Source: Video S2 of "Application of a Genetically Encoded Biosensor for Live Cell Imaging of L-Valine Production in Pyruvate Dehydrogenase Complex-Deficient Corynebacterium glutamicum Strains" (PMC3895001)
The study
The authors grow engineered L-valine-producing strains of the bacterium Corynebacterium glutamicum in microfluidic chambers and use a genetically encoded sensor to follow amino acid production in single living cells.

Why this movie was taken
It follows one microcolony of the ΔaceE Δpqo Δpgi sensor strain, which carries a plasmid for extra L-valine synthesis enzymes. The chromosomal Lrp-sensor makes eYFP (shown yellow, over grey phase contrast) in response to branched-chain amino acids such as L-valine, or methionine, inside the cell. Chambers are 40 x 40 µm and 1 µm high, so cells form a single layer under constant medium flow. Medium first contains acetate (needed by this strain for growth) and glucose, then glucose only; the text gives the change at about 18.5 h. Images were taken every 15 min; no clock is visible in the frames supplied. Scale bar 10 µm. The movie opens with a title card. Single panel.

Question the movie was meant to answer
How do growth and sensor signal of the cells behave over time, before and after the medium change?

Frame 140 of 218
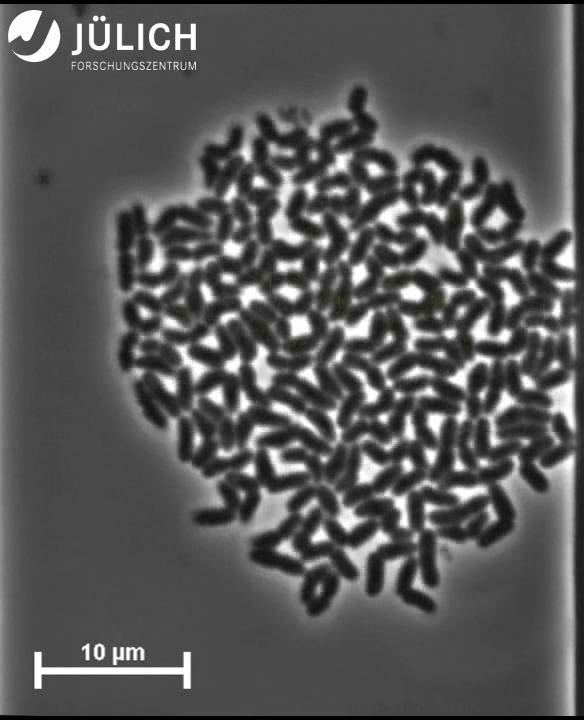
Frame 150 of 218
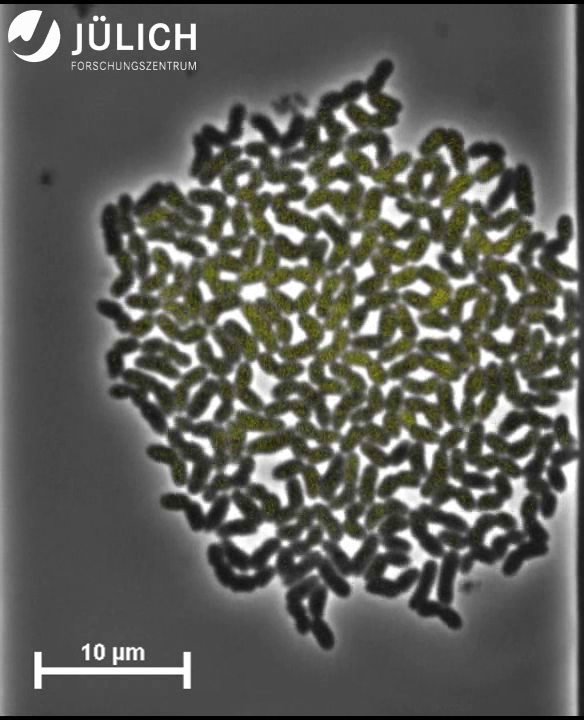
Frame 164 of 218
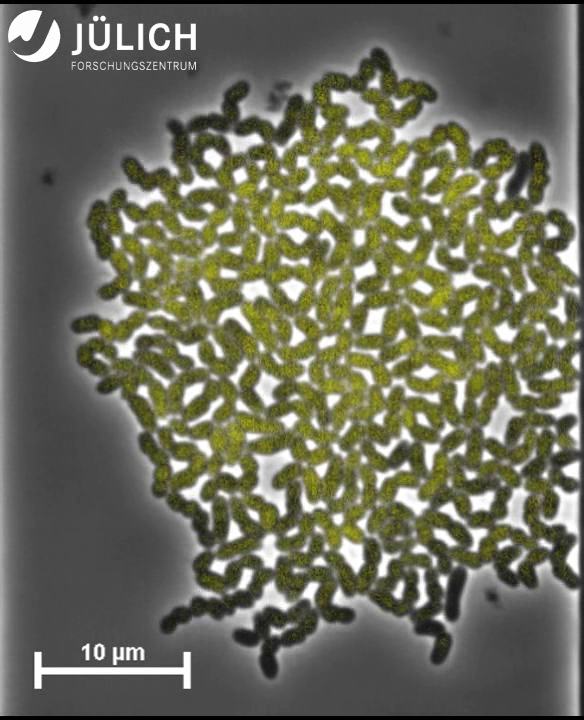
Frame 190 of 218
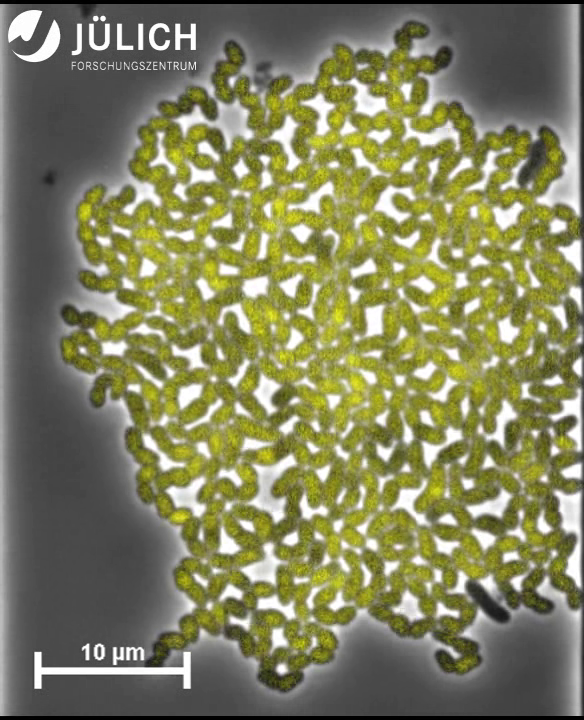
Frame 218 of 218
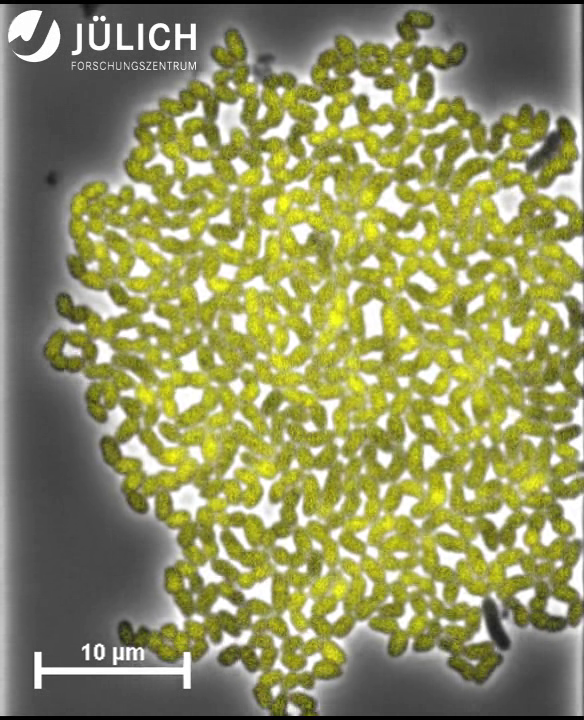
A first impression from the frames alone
Two rods combine a silent sensor with failure to divide or become segmented. Frames show two smooth, elongated rods that stay dark while neighbours become beaded, short and eYFP-positive. Both absences occur together: no sensor response and no starvation-type segmentation. Because the sensor is chromosomal (background), loss of the production plasmid alone would not obviously explain the failure to septate. A cell that stopped all protein synthesis around the switch, or died without lysing, would explain both (inference). A dormant subpopulation is the more interesting alternative.

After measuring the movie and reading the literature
Two shut-down bacteria in an otherwise switching colony
After the food change, two of several hundred bacteria stopped growing, did not divide again and did not light up, and both turned paler under the microscope (one clearly, one slightly), a kind of cell the authors already described as 'dead or dormant'.

No dye, plasmid marker or acetate return exists for this movie, so whether these two cells are dead or dormant is untested here.

When this L-valine producer loses acetate, its cells slow, keep dividing into short beads and switch on the amino-acid sensor. Two rods at the right-hand rim of Video S2 do not. They are 2 of roughly 300-600 cells in one colony (approximate automatic count). At frames 205 and 218 a scan found only these two dark objects inside the colony; at 168 it found three others that later lit up or dropped below threshold, and at 193 its mask missed the lower rod.

They are not cells that kept lengthening while division failed. At about 3.0-3.9 µm, they stopped elongating by frame 130 (upper) and between 130 and 144 (lower, within tracing error). That is around or before neighbours first turned yellow, near 140-144. At frame 150 the upper rod's yellow index was 0 and the cell touching it 9; at 168 they were 2 and 46. Late values of 7-8 (upper) and 3 (lower) are probably spill-over, but weak expression is not excluded.

Both rods paled in phase contrast: the upper from 26 to 47 grey levels, beyond the colony's 97th percentile (44), the lower from 25 to 38, within the colony's range. The cell touching the upper rod stayed at 22-26. An early general shutdown explains missing growth, division and reporter together (inference, about 90%). Death is the likelier form, about 75% for the upper rod and 65% for the lower.

Video S3, same strain, contains one clear example, chosen by the authors, which flickered faintly yellow first. Video S1 has dark pale cells, but I did not trace their growth and some dark rim cells later lit dimly. Videos S4 and S5 mostly show dark cells that keep growing, a different class.

The paper already reports this class: cells that 'neither initiated L-valine production nor showed growth' and 'might either represent dead or dormant cells' (Fig. 4 III). It adds that over 95% of eYFP-negative sorted cells failed to grow and stained with propidium iodide, data not shown. Figs 1 and 5 and Figs S1-S3 do not show it. Later calcein work separates non-viable from dormant C. glutamicum and sees division continue under carbon depletion. What is left as new is two more examples, with their length, paling and missing segmentation measured. Interest is low.

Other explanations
1) Dormant but viable (about 20%; higher for B than A). For: intact outline, B only slightly pale, authors leave it open. Against: progressive paling of A; the paper's PI and plating data. Test needed: acetate return or viability dye; neither can be run. 
2) Very late or slow responder still alive (counted within the 20%). For: non-zero late yellow index; late lighting of some dark S1 rim cells. Against: no growth or division for about 37-44 images, and B, which has less bright contact, stays near 3. 
3) Plasmid loss or broken sensor alone in an active cell (about 3%). Does not explain growth arrest; Crimson-high/eYFP-low cells were <1%. Plasmid marker is not in this movie. 
4) Growing non-producer, paper's class V (<2%): length flat or falling. 
5) Division block with continued elongation (<2%): rods are about 3.0-3.9 µm and did not lengthen. The first reader's 'elongated' is true only relative to the beaded neighbours. 
6) Focus, bleaching or display artefact (<1%): frame 138 is defocused, but bright cells lie beside the rods in the later frames.

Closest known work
Nearest: PMC3895001 (opened, source): same strain, same class, same dead-or-dormant reading. Left as new: only a further example (2 cells) with length, paling and missing segmentation measured. 
PMC4625966 (opened, passages): C. glutamicum, calcein-AM; under carbon depletion division continues to smaller descendants; distinguishes non-viable from non-growing active cells; rare dormant cells in 10 of 10 chambers after carbon return. Differs: growing wild type, esterase dye, recovery tested. 
PMC3917458 (opened, passages): C. glutamicum flow cytometry; PI-stained sorted cells <1% survival. Differs: no time-lapse. 
PMC12642563 (not opened; snippet only): yeast 'arresters' after a nutrient shift.

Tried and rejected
First threshold/watershed segmentation merged cells and was discarded. Threshold-based lengths failed where rods touch neighbours (e.g. A 19.4 at 140, B 66.9 at 150); hand lengths used. Mean intensity along a straight axis was unreliable on curved rods; replaced by transverse minima. The masked scan missed B at frame 193 and found three extra dark patches at 168. The segment count is approximate, not a hand count. Yellow compositing may lower blue in bright cells, which weakens rod-versus-colony comparison but not the rise within a rod. Lineage followed back only to about frames 122-128, so kinship of the rods is untested. Literature searches: checks.

